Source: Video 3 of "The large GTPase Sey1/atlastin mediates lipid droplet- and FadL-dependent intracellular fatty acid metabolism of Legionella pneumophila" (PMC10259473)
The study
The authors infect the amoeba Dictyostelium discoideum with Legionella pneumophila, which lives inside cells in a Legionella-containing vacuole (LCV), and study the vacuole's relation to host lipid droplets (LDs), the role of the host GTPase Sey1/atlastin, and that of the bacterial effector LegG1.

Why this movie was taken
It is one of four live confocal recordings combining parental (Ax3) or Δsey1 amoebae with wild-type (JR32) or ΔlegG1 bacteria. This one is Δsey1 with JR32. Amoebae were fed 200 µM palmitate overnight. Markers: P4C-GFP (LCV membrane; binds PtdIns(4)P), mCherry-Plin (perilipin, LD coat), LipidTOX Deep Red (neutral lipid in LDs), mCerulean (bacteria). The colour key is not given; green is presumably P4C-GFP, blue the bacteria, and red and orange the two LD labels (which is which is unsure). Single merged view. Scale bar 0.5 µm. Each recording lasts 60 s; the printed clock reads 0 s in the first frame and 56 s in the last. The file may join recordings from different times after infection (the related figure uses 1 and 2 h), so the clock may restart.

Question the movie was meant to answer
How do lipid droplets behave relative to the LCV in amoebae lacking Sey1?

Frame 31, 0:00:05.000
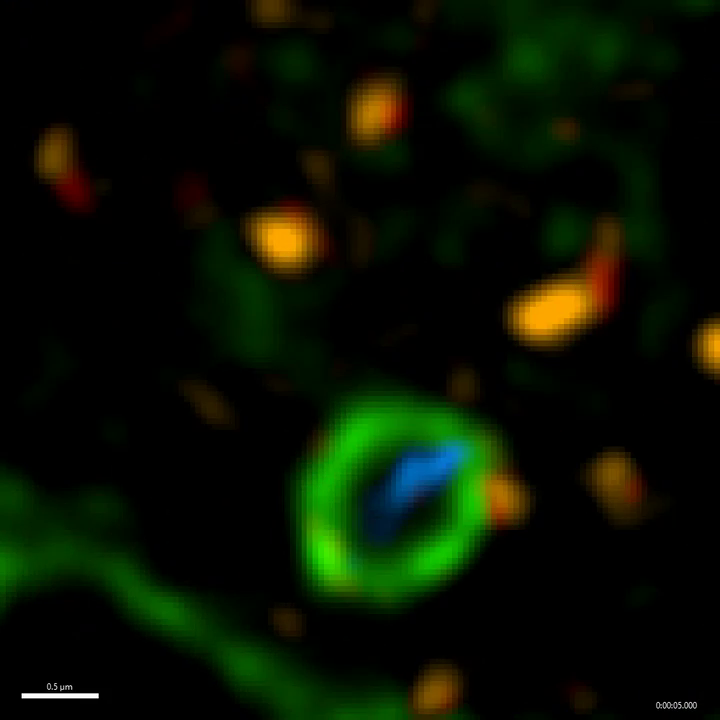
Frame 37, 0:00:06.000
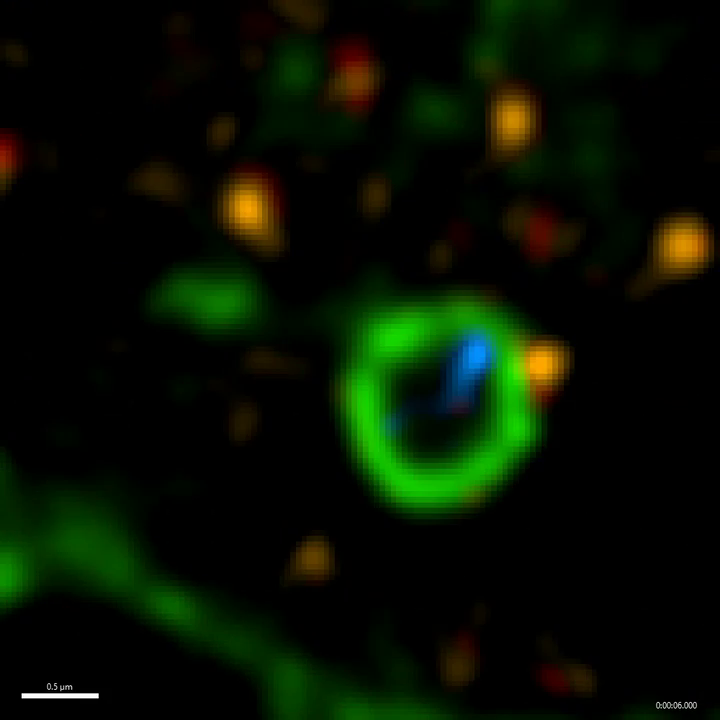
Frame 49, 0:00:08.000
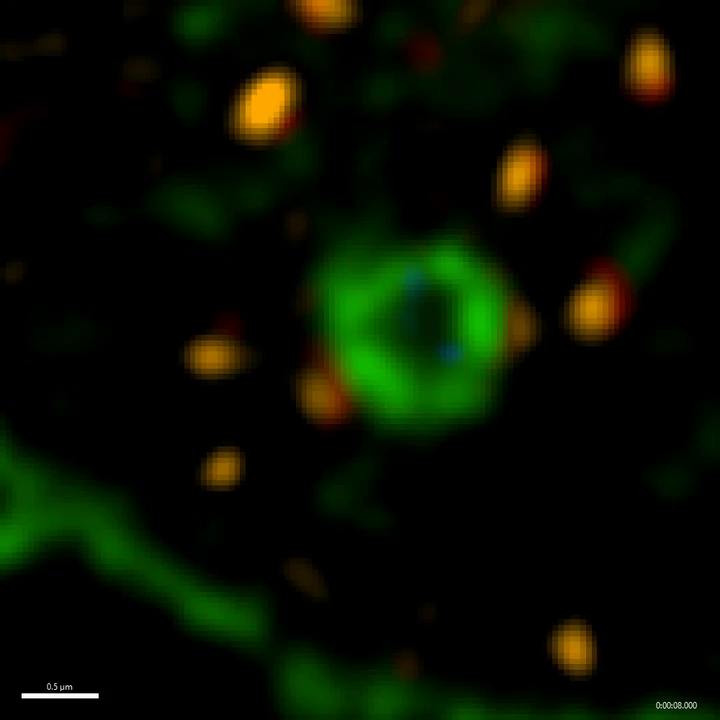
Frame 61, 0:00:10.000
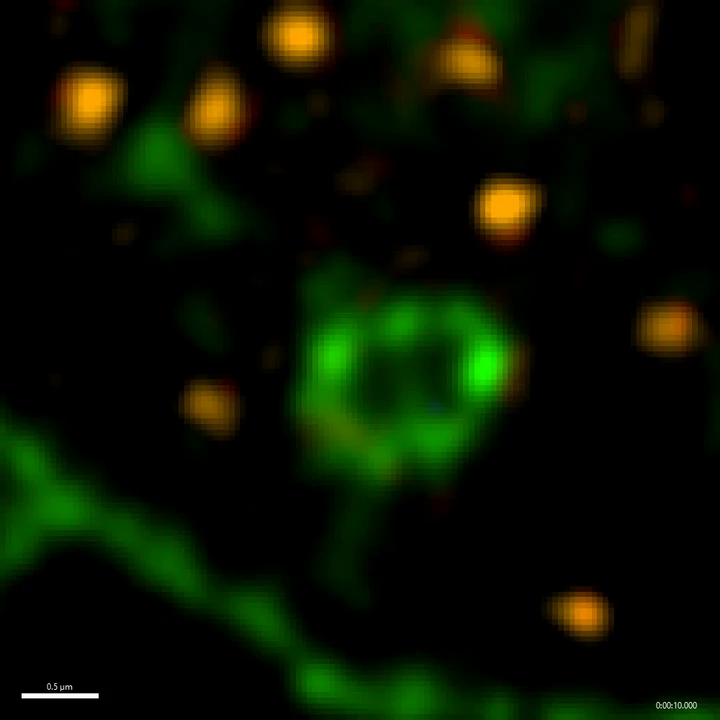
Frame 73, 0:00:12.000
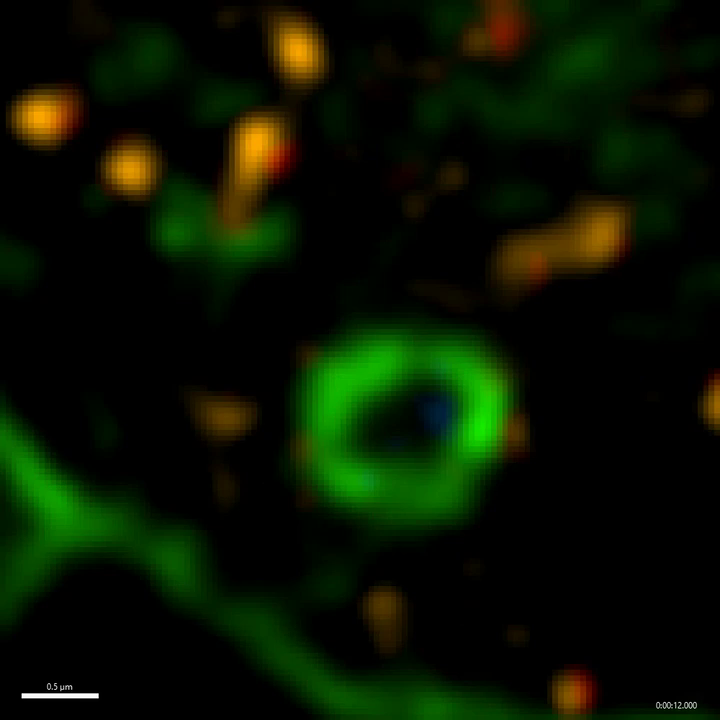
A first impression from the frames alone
Droplet contact coincides with the bacterial end nearest the vacuole membrane. Seen: whenever the bacterium is clearly in plane with a flank droplet (5-6, 32, 45-51 s), its bright end lies just inside the same part of the PtdIns(4)P membrane that the droplet touches outside. Established: the Legionella Dot/Icm secretion system works mainly at the bacterial poles. Inference: effectors delivered at that pole could make a local membrane patch or ER contact that holds droplets. This is one vacuole, and the same view is sampled repeatedly, so chance alignment remains possible.

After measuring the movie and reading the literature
Fat droplet sits near one bacterial end
In one amoeba lacking Sey1, a fat droplet touches the Legionella vacuole on the same side as the bacterium's bright end every time the bacterium is clearly in view, usually about 30 degrees away, but this is a single vacuole, three other movies do not confirm it, and whether secretion at that end holds the droplet was not tested.

The deciding tests cannot be run here: the movie is a single optical plane of one vacuole, without a label for the secretion system, its effectors or the ER. The one repeat test that could be run, bright-end alignment in the other movies, came out against the claim: 0 of 3 exceed a time-shift control.

Legionella lives in a vacuole that host fat droplets touch. The first reader saw a droplet touching the vacuole beside the brighter end of the bacterium in a Sey1-deficient amoeba, and proposed that secretion at that pole holds it.

What is seen: the movie has 57 time points. The bacterium is clear at 15, in five runs, and a right-flank droplet touches the vacuole at all 15, against 13 of 40 other measured points. The excess survives 11 of 12 threshold choices at p<0.05, though every p value comes from one vacuole. The bright end and droplet are within 45 degrees at 13 of 15 points but do not coincide: the mean offset is 31 degrees, about 0.37 um along the membrane, and run means span 14 to 60 degrees. A second contact, roughly opposite, also occurs, in 3 of the 15.

Evidence on whether they are linked is mixed. At clear points their directions do not vary together (r=0.13). Adding dim points raises this to r=0.79, mainly through three points where both lie lower. That could be a link, but a turning vacuole or a changing section would do the same. I therefore withdraw my earlier statement that they do not covary.

The simplest reading is one droplet and one bacterial end sharing a side and a depth. A random droplet would lie within 40 degrees of a named end 22% of the time. Across the other movies, 11 of 21, 4 of 11 and 7 of 27 contacts lie within 45 degrees of the bright end; video 4 leans towards either pole, without significance.

The source paper does not discuss position relative to poles in the passages read. One tomogram shows a droplet at a bacterium's rounded end, and Fig 4A shows what looks like frame 301, but its 120 min Sey1-deficient panel has contact away from the bright end. Isolated vacuoles show contacts near ends and along sides. Earlier cryo-ET places Dot/Icm at poles tethered to the vacuole membrane, so polar docking is plausible.

I keep a near-pole contact seen repeatedly in one vacuole. The mechanism is untested, and I claim nothing about other vacuoles.

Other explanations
1. Polar Dot/Icm delivery makes a droplet-holding patch (first reader): about 0.13. For: 15 of 15 co-occurrence; r=0.79 with dim points; Dot/Icm is polar in JR32 and poles tether to the membrane; droplet accumulation needs IcmT; one tomogram shows a droplet at a bacterial end. Against: mean offset 31 degrees; opposite contact; 0 of 3 movies; a published delta-sey1 JR32 120 min contact lies away from the bright end. No Dot/Icm, effector or ER marker is in the movie.
2. Shape: the end of a rod is near or pushes out the wall, which then meets droplets first, without secretion: about 0.11. For: elongated vacuole with a droplet cluster by one pole in video 1. Against: this vacuole is nearly round.
3. Optical cause: about 0.04. Red (LipidTOX) is displaced from orange in 81 main-movie droplets by a mean of 5.6, 1.5 display pixels (0.037, 0.010 um), which may be channel shift, motion between channels or real structure, and the selection favoured displaced droplets. It is about ten times smaller than the 0.37 um separation. Blue registration could not be measured. Against bleed-through: bright droplets elsewhere carry no blue.

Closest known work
Nearest: PMC8510526 (opened, passages). Cryo-ET in Dictyostelium and Acanthamoeba: Dot/Icm at the poles of JR32, up to half of poles <35 nm from the LCV membrane, indentations at T4SS sites; its introduction says many effectors stay on the membrane next to poles. Passages read do not mention droplets. Left as new: only that, in one delta-sey1 vacuole, a droplet contact stays on the side of one bacterial end for about a minute.
PMC10259473 (opened): this movie; contact, its Dot/Icm dependence, one tomogram with a droplet at a bacterial end; position not measured.
PMC10117887 (opened, passages): review of pathogen vacuole contact sites; no polar droplet contact in passages returned.
PMC3777869 and PMC9757750 (abstract openings only): LegG1 on LCVs; LegA15 on droplets; nothing about poles in what I saw.

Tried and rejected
Withdrawn from my first draft: that the offset is constant and that bacterium and droplet directions do not covary. Both hold only for clear-blue points; dim points change them.
Tests that cannot be run here: 3D angle between pole and contact (single plane, no stack); many-vacuole comparison (one vacuole per movie); polarity mutant; Dot/Icm, effector or ER localisation; blue-channel registration (merged, deconvolved view).
First segmentation returned only the main movie and missed several points; repeated at quarter size. Masks in videos 2 and 4 fail or shrink when the vacuole leaves focus; 2 main points are unsegmented. Angle tests across movies used blue >=90 and elongation >=1.3, which drops round or dim bacteria. Splices or duplicated points in the main movie: none seen.

